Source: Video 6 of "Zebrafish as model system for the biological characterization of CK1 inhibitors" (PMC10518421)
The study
The authors test whether zebrafish embryos can be used to evaluate small-molecule inhibitors of the kinase CK1δ. They compare human and zebrafish CK1 enzymes in vitro, treat embryos with inhibitors, and for comparison knock down the two zebrafish CK1δ genes, csnk1da and csnk1db, with morpholinos.

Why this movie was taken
It belongs to a set of six heart movies of inhibitor-treated and morpholino-injected embryos and their controls. This embryo (TüAB wild-type strain) was injected into the yolk at the fertilized egg stage with a translation-blocking morpholino against csnk1db. Single panel, transmitted light, no fluorescent marker; the view is of the heart region of a living embryo immobilized in 2.5% methylcellulose, on an inverted stereo microscope. Age is probably 72 hours post fertilization, as in the matching still figure. Frame interval and scale are not given.

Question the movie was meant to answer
What do the shape, beating and blood movement of the heart look like after csnk1db knockdown?

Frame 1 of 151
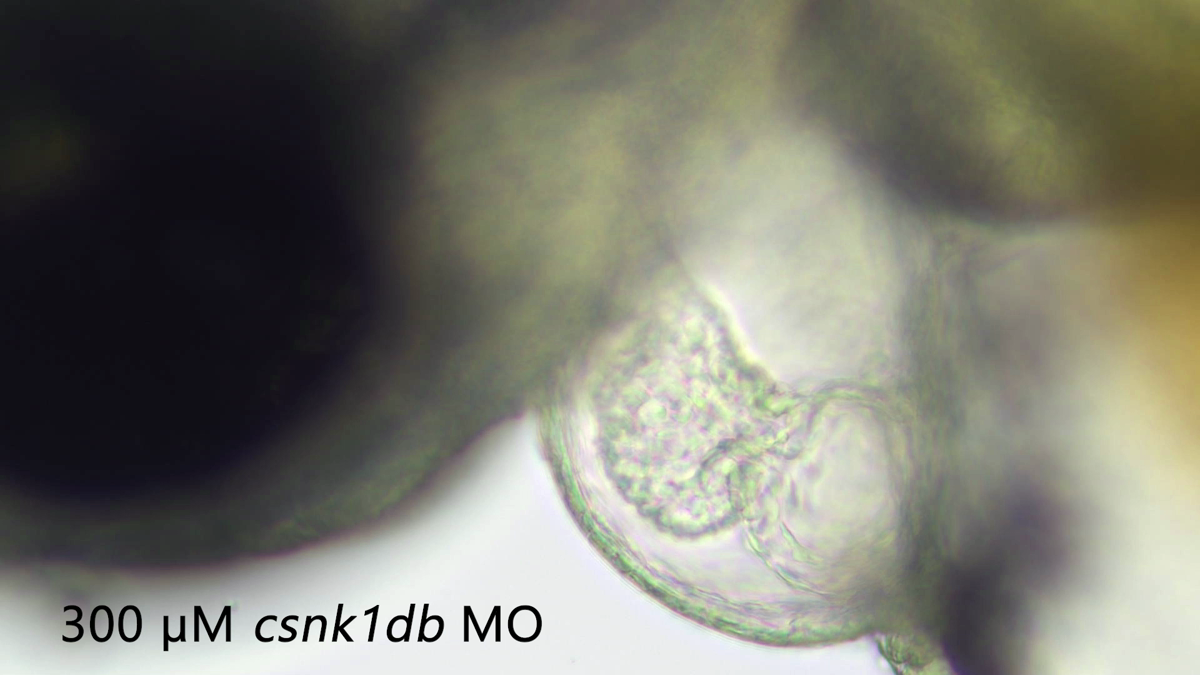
This is the two-chambered heart of a living zebrafish embryo, probably about three days old, lying between the pigmented eye and the yolk. Normally, pacemaker cells at the inflow end trigger the thin-walled atrium, which fills the ventricle. After a delay at the atrioventricular canal, the thicker ventricle ejects blood toward the gills and head, while the canal's endocardial cushions, or developing valve leaflets, limit backflow. By this age the heart tube has usually looped, bringing the chambers side by side. The morpholino should block translation of csnk1db mRNA and so lower one of the two CK1δ kinases; the movie asks whether heart form, rhythm and blood transport suffer.

The ventricle, nearer the head, has a compact, cobbled wall, probably bulging cardiomyocytes and early trabeculae. A narrow waist, the likely atrioventricular canal, joins it to a paler, thin-walled atrium on the yolk side. Clear fluid separates the heart from a bulging pericardial wall, suggesting pericardial oedema, which often accompanies poor cardiac output but is not specific to one gene's loss. I see no obvious mass of blood cells in either chamber. The ventricle may be contracted while the atrium fills, but one frame cannot establish phase, beating or flow.

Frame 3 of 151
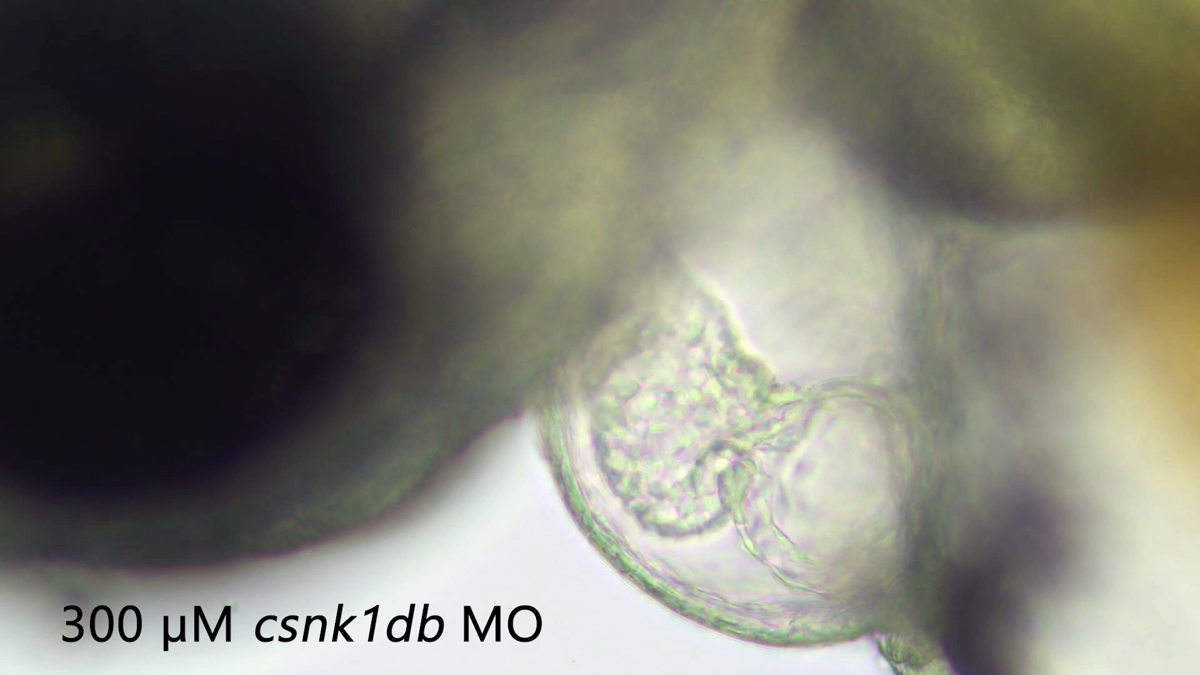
The ventricle is probably starting to relax and fill, so this is the first evidence in the movie that the heart wall is moving. The second frame merely repeats the first, so the stillness before it says nothing about a pause in the beat. In the third, the cobbles of the ventricular wall look larger and more loosely packed, and the wall's upper, head-side part shifts slightly outward, as expected when shortened cardiomyocytes lengthen. This fits the earlier guess that the ventricle began contracted, though a small rotation of the chamber through the focal plane could produce part of the change.

At the atrioventricular canal, the ventricular margin curls into a sharper fold, and the atrium shows a clearer gap between its outer wall and inner contour. That gap is perhaps cardiac jelly between myocardium and endocardium. The atrium may be beginning to squeeze, but its outline barely changes. No blood cells visibly cross the canal, so wall motion does not yet demonstrate effective flow.

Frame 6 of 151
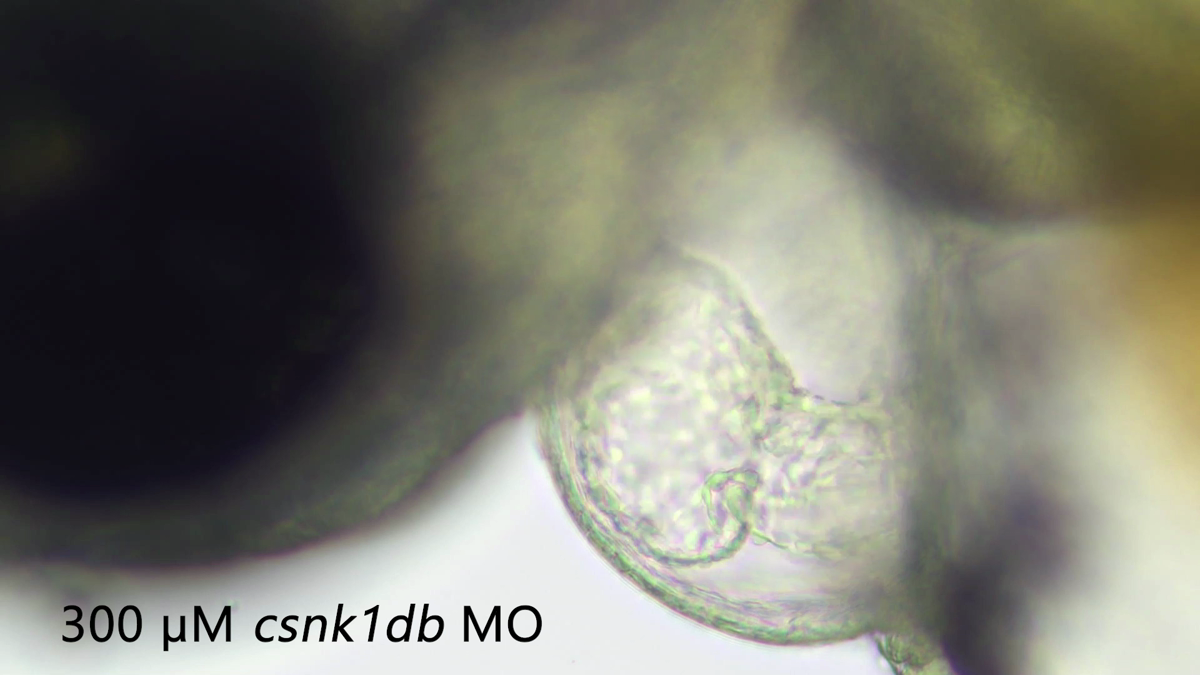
The atrium contracts and the ventricle fills, so the two chambers work in sequence despite the knockdown. The ventricle enlarges steadily, its lower wall rounding out toward the pericardial wall while its dense cobbles spread and pale, as expected when cardiomyocytes are stretched over a filling lumen. This strengthens the reading that it began contracted. The atrium narrows only slightly at first, then collapses abruptly in the last step: its lower wall rises, its smooth clear cavity disappears, and a crumpled texture replaces it. Ventricular relaxation therefore begins before the main atrial squeeze, which probably completes filling.

At the atrioventricular canal, the lower fold bends into the ventricle and the passage appears wider, consistent with forward flow. The atrial texture is probably shortened, crowded wall cells, though blood cells could contribute; I cannot follow any through the canal. Fluid is probably moving forward, but red-cell transport remains unproven.

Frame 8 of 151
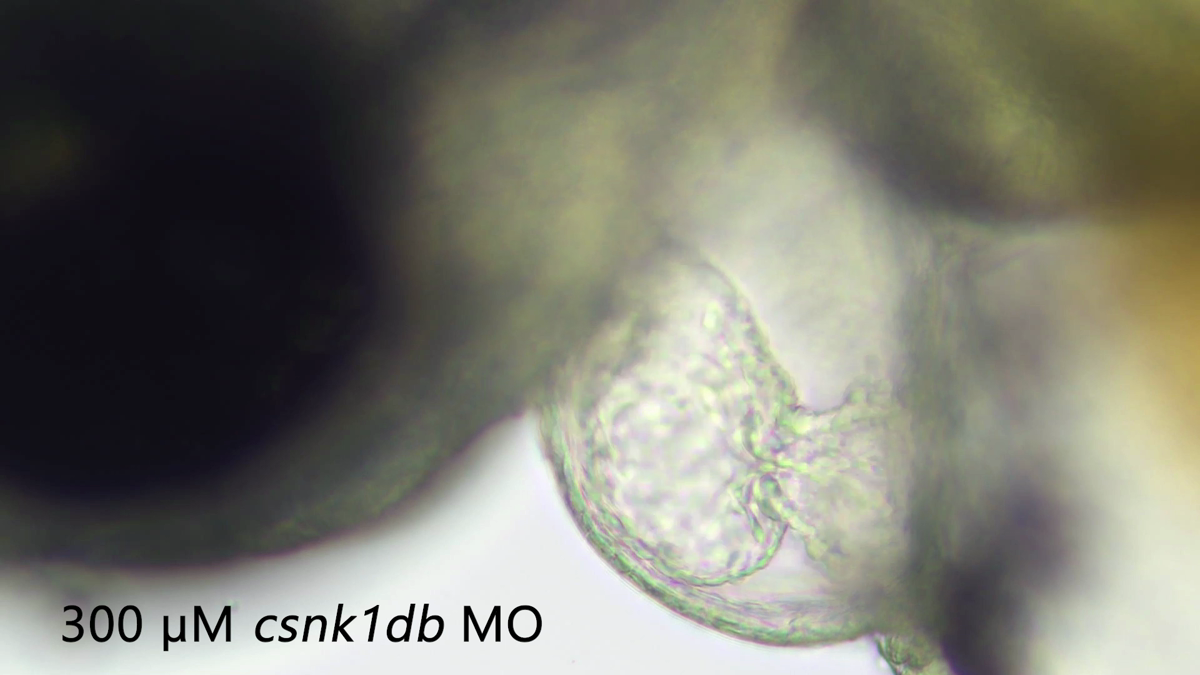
The ventricle is passing from filling to early contraction, and the atrioventricular canal closes between the chambers. The two opposing folds at the canal, which left a gap before, first swing together until their tips meet. They are then drawn or pushed back toward the atrium into a tight pinch, while the ventricle's lower shoulder bulges the same way. Rising ventricular pressure would do this, probably helped by contraction of the canal's own muscle; the folds are likely myocardium lined by endocardial cushion, not mature leaflets.

The ventricle has stopped enlarging, its cobbles darken, and its wall thickens on the head side, as expected when cardiomyocytes start to shorten, although ejection is not yet obvious. The atrium stays narrow at the canal, but its lower wall begins to slope outward, so it may be starting to relax. The closure suggests that the canal can resist backflow after knockdown, but no red cells cross to test whether it seals.

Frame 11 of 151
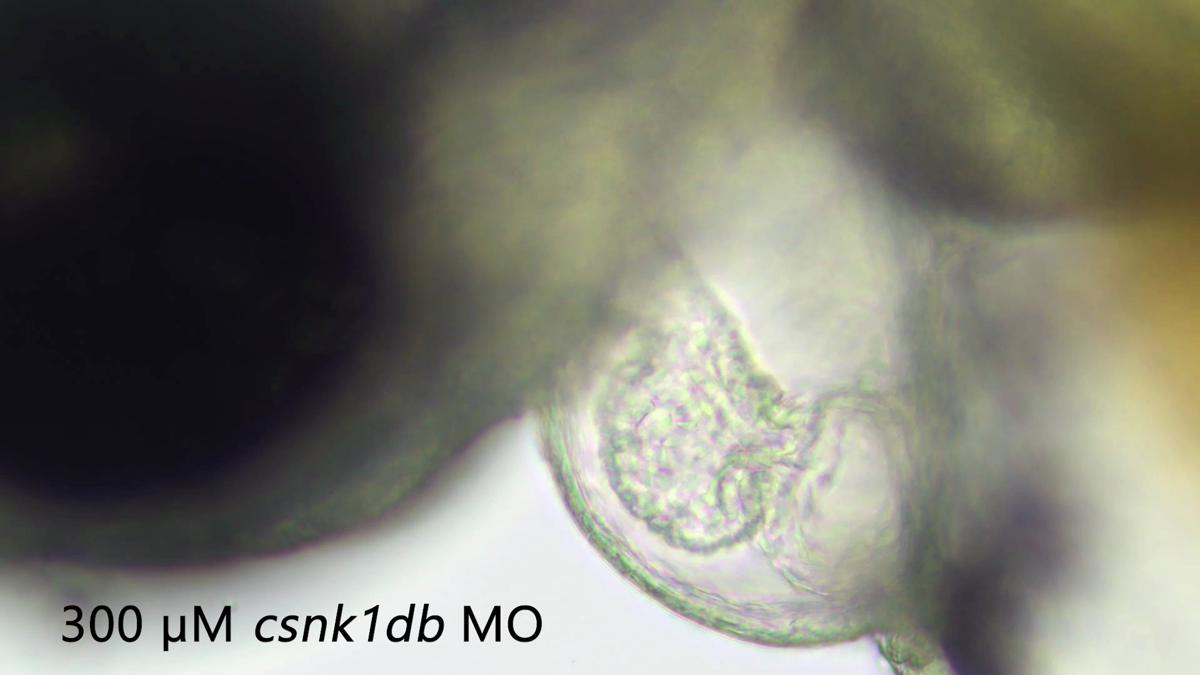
The ventricle contracts while the atrium relaxes and refills, completing the alternation that began with atrial squeeze. The ventricular wall pulls away from the pericardium, thickens, and its cobbles crowd together as cardiomyocytes shorten around a shrinking lumen. Shortening runs through all three steps, slightly fastest at first, and narrows the ventricle by about a fifth across the line measured. The outflow end is blurred, so ejection toward the head is inferred.

The atrium first rounds up, then opens quickly: its crumpled texture gives way to a smooth, clear cavity with an inner contour inside the outer wall. Because that contour returns with expansion, it fits an endocardial lining, with jelly between. Ventricular shrinkage may help draw the atrium open within the shared pericardial space.

At the canal, the pinch lengthens into closely apposed folds, the lower curling into the ventricle. They look shut, but without visible red cells I cannot exclude atrial filling by backflow. The heart now resembles its starting state, suggesting about ten frames per beat.

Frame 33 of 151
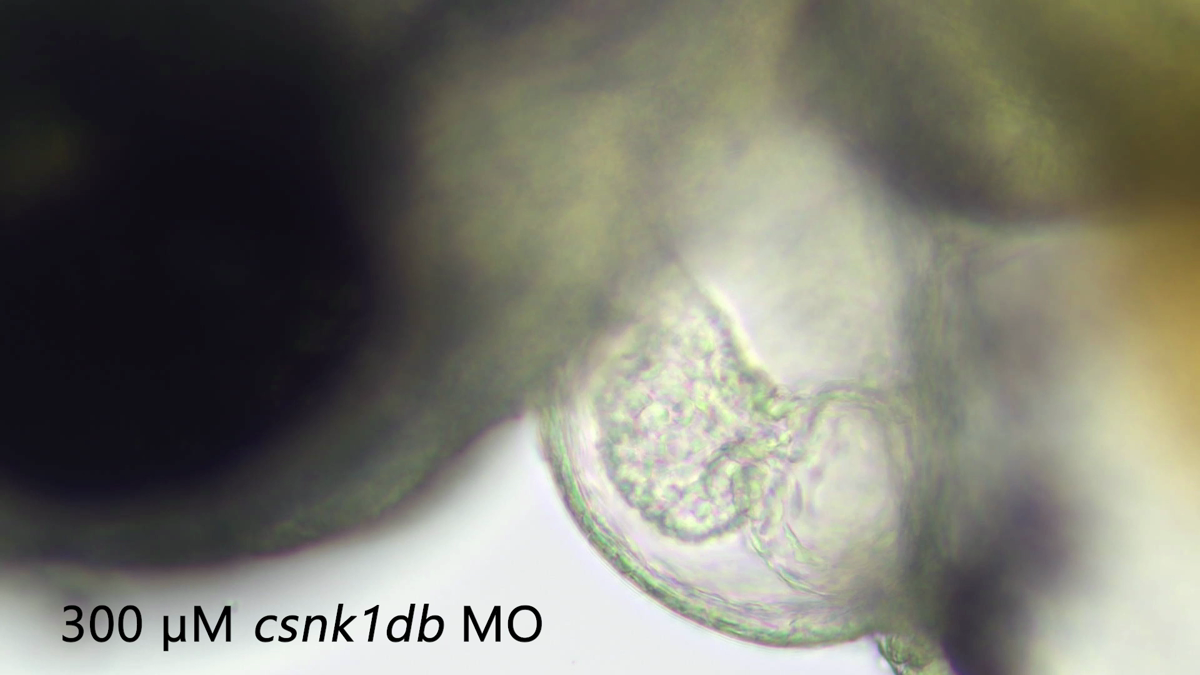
The heart keeps a regular, one-to-one rhythm after csnk1db knockdown. About two beats have passed, and the ventricle and atrium at frame 32 almost match frame 11, which refines the period to roughly 10.5 frames. Every atrial squeeze seen is followed by a ventricular contraction, so conduction through the canal appears intact. Without the frame interval, I cannot call the rate slow or normal.

The beat also helps identify the cells. Individual ventricular cobbles return to the same places, so they are probably wall cardiomyocytes rather than circulating blood. Dark flecks in the relaxed atrium also return, suggesting wall or endocardial cells. That clear, thin-walled chamber should reveal a dense stream of red cells, yet none is evident. Poor contrast is an unlikely reason: in the same set of movies the control-morpholino heart fills with a dense mass of haemoglobin-rich cells, and the csnk1da-morphant heart shows separate ones. Few or no red cells therefore seem to reach the part of this heart in view, and contraction alone does not prove useful blood transport.

The canal again opens, pinches and closes, while the fluid-filled pericardial space looks unchanged.

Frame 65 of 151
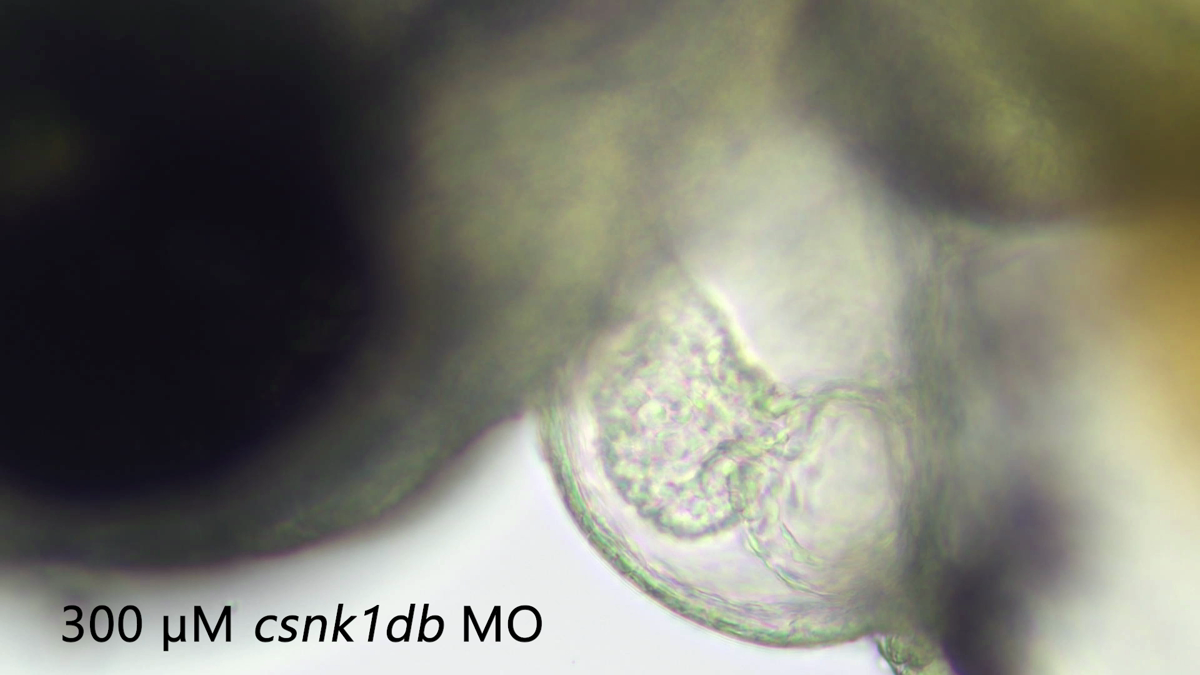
The heart is in a stable beating state, with no sign of fatigue, dropped beats or progressive dilation. Both chambers and the canal folds come back to almost the same form as at frame 33, as expected if about three beats of roughly 10.5 frames have passed. The latest beat keeps its order: the ventricle begins to relax, the atrium squeezes abruptly, the canal pinches, then the ventricle shortens quickly before slowing.

At peak filling the ventricular wall stretches thin and nearly touches the pericardium on the head side, then pulls well inward, narrowing by a little over a quarter along the line measured. Cardiomyocyte contraction therefore looks substantial. The gap on that side appears only when the ventricle is contracted, but a large, still, clear space between the heart's dorsal side and the yolk stays open throughout, about 0.7 of the full ventricle's area in this view. It is probably pericardial fluid, so oedema may be more than mild.

The full ventricle turns paler, the opposite of the control-morpholino heart, whose filling ventricle deepens with red cells. A near-absence of circulating red cells now seems a likelier explanation than a weak pump. In other work, embryos lacking circulating blood cells still pattern their heart chambers normally [PMC2773122].

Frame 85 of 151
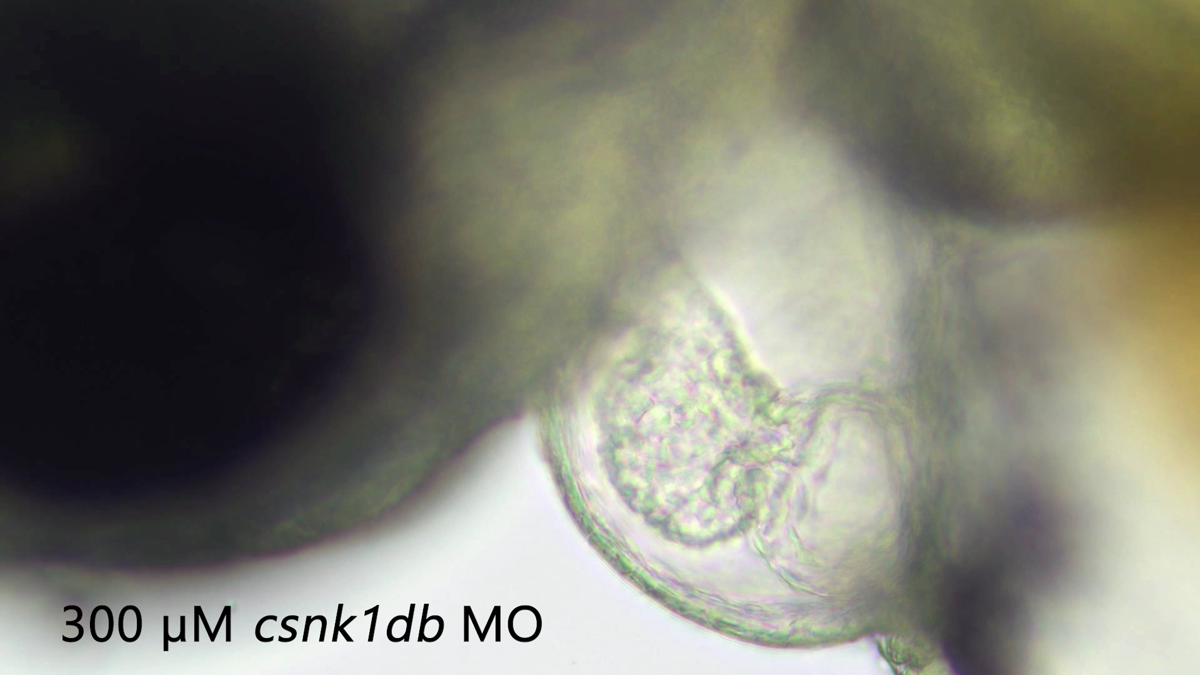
The heart goes on pumping unchanged, about two beats later. The current frame catches the ventricle just short of the contracted state seen at frame 65, as a period of roughly 10.5 frames predicts, so the pacemaker has neither sped up nor slowed detectably.

The latest beat shows more of how the atrium works. At full squeeze its wall gathers into pleats running from inflow to canal, suggesting that cardiomyocytes shorten mostly around the chamber and crumple its lining lengthwise. The canal folds point into the ventricle, then their tips meet while the ventricle is still fullest and the atrium still squeezed. Closure therefore begins before obvious ventricular shortening, probably as inflow stops and canal muscle tightens; rising pressure then presses the folds back.

No red cells are evident, so forward flow remains inferred. The preserved beat could reflect compensation by csnk1da or another CK1, or incomplete knockdown; the movie cannot distinguish these.

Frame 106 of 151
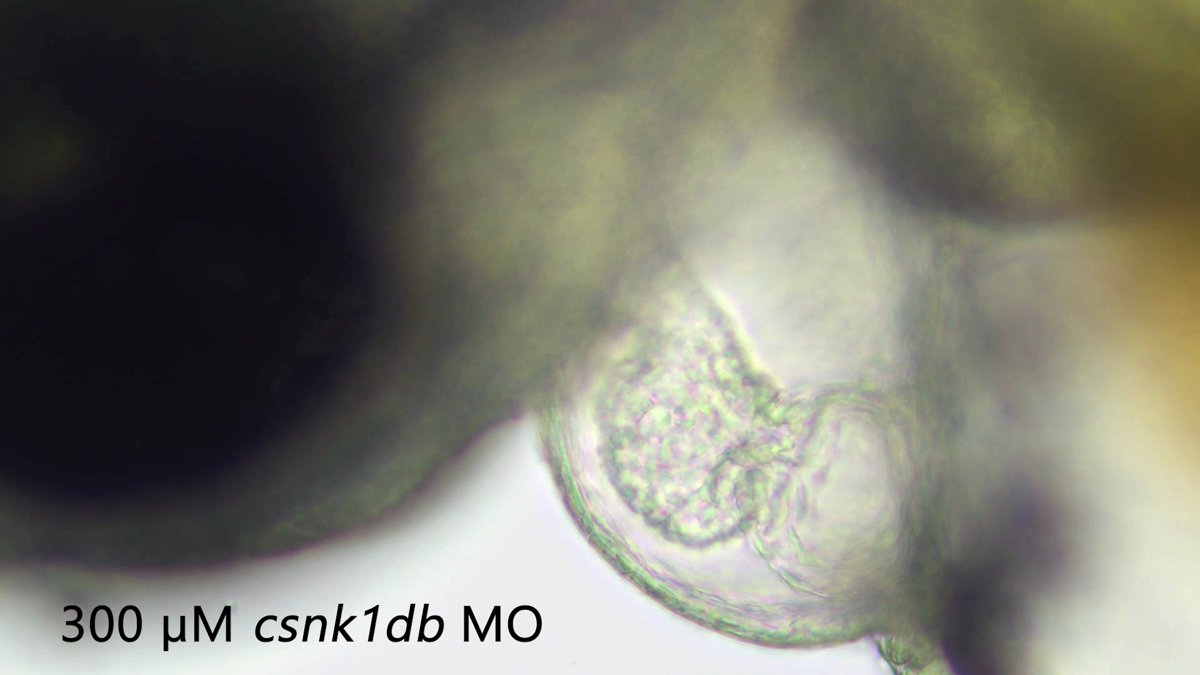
The heart keeps the same rhythm and form for two more beats. Both chambers and the canal folds return almost exactly to their state at frame 85, and come close to it between frames 95 and 96, so the period stays near 10.5 frames with no sign of beat-to-beat variability.

The latest beat divides ventricular filling into two steps. The ventricle first regains roughly half of its width while the atrium stays round and smooth-walled, shrinking only toward the end of this step; then the atrium collapses into pleats and tops it up. During the first step, relaxing ventricular muscle probably draws fluid through an atrium that is refilled from the veins almost as fast as it empties. Backflow from the blurred outflow end could also contribute, and without visible red cells I cannot separate the two. The canal folds again meet around peak filling, before strong ventricular shortening. Relaxation as well as contraction is therefore visible after knockdown, though these frames alone cannot say whether either is of normal strength.

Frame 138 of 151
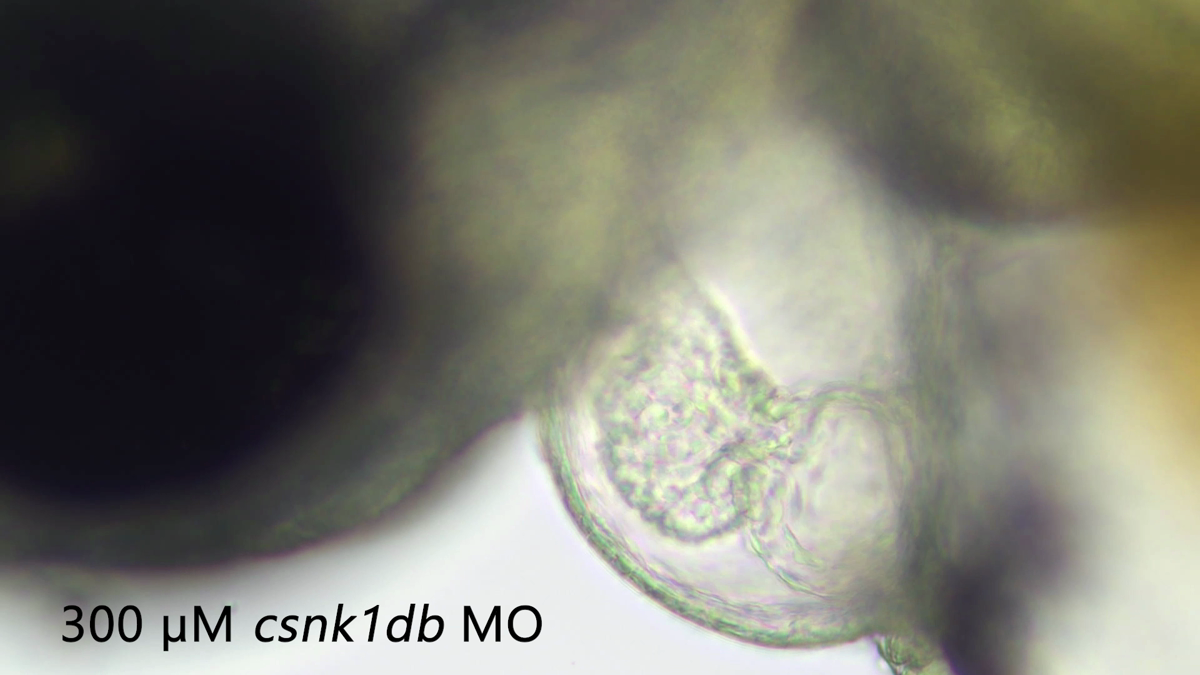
The heart remains in the same steady state after about three more beats. The ventricle is only slightly further into contraction than at frame 106, whose state falls midway between the current frame and the one before. The timing still fits about 10.5 frames per beat, and the ventricle still swings over the same range of widths as at the start, so it has neither dilated nor weakened.

The latest beat adds support for mechanical coupling between the chambers. As the ventricle shortens, its lower hinge with the atrium is first bulged toward the atrium, then drawn headward, while the atrium changes from pleated to smooth and round, widening into the space the ventricle vacates. The shrinking ventricle therefore probably helps pull the atrium open, much as movement of the atrioventricular plane does in adult mammalian hearts. Passive atrial relaxation and venous pressure could also contribute.

The pericardial wall stays in place and no stream of red cells appears, so csnk1db-morphant pumping looks coordinated, but blood transport remains unproven.

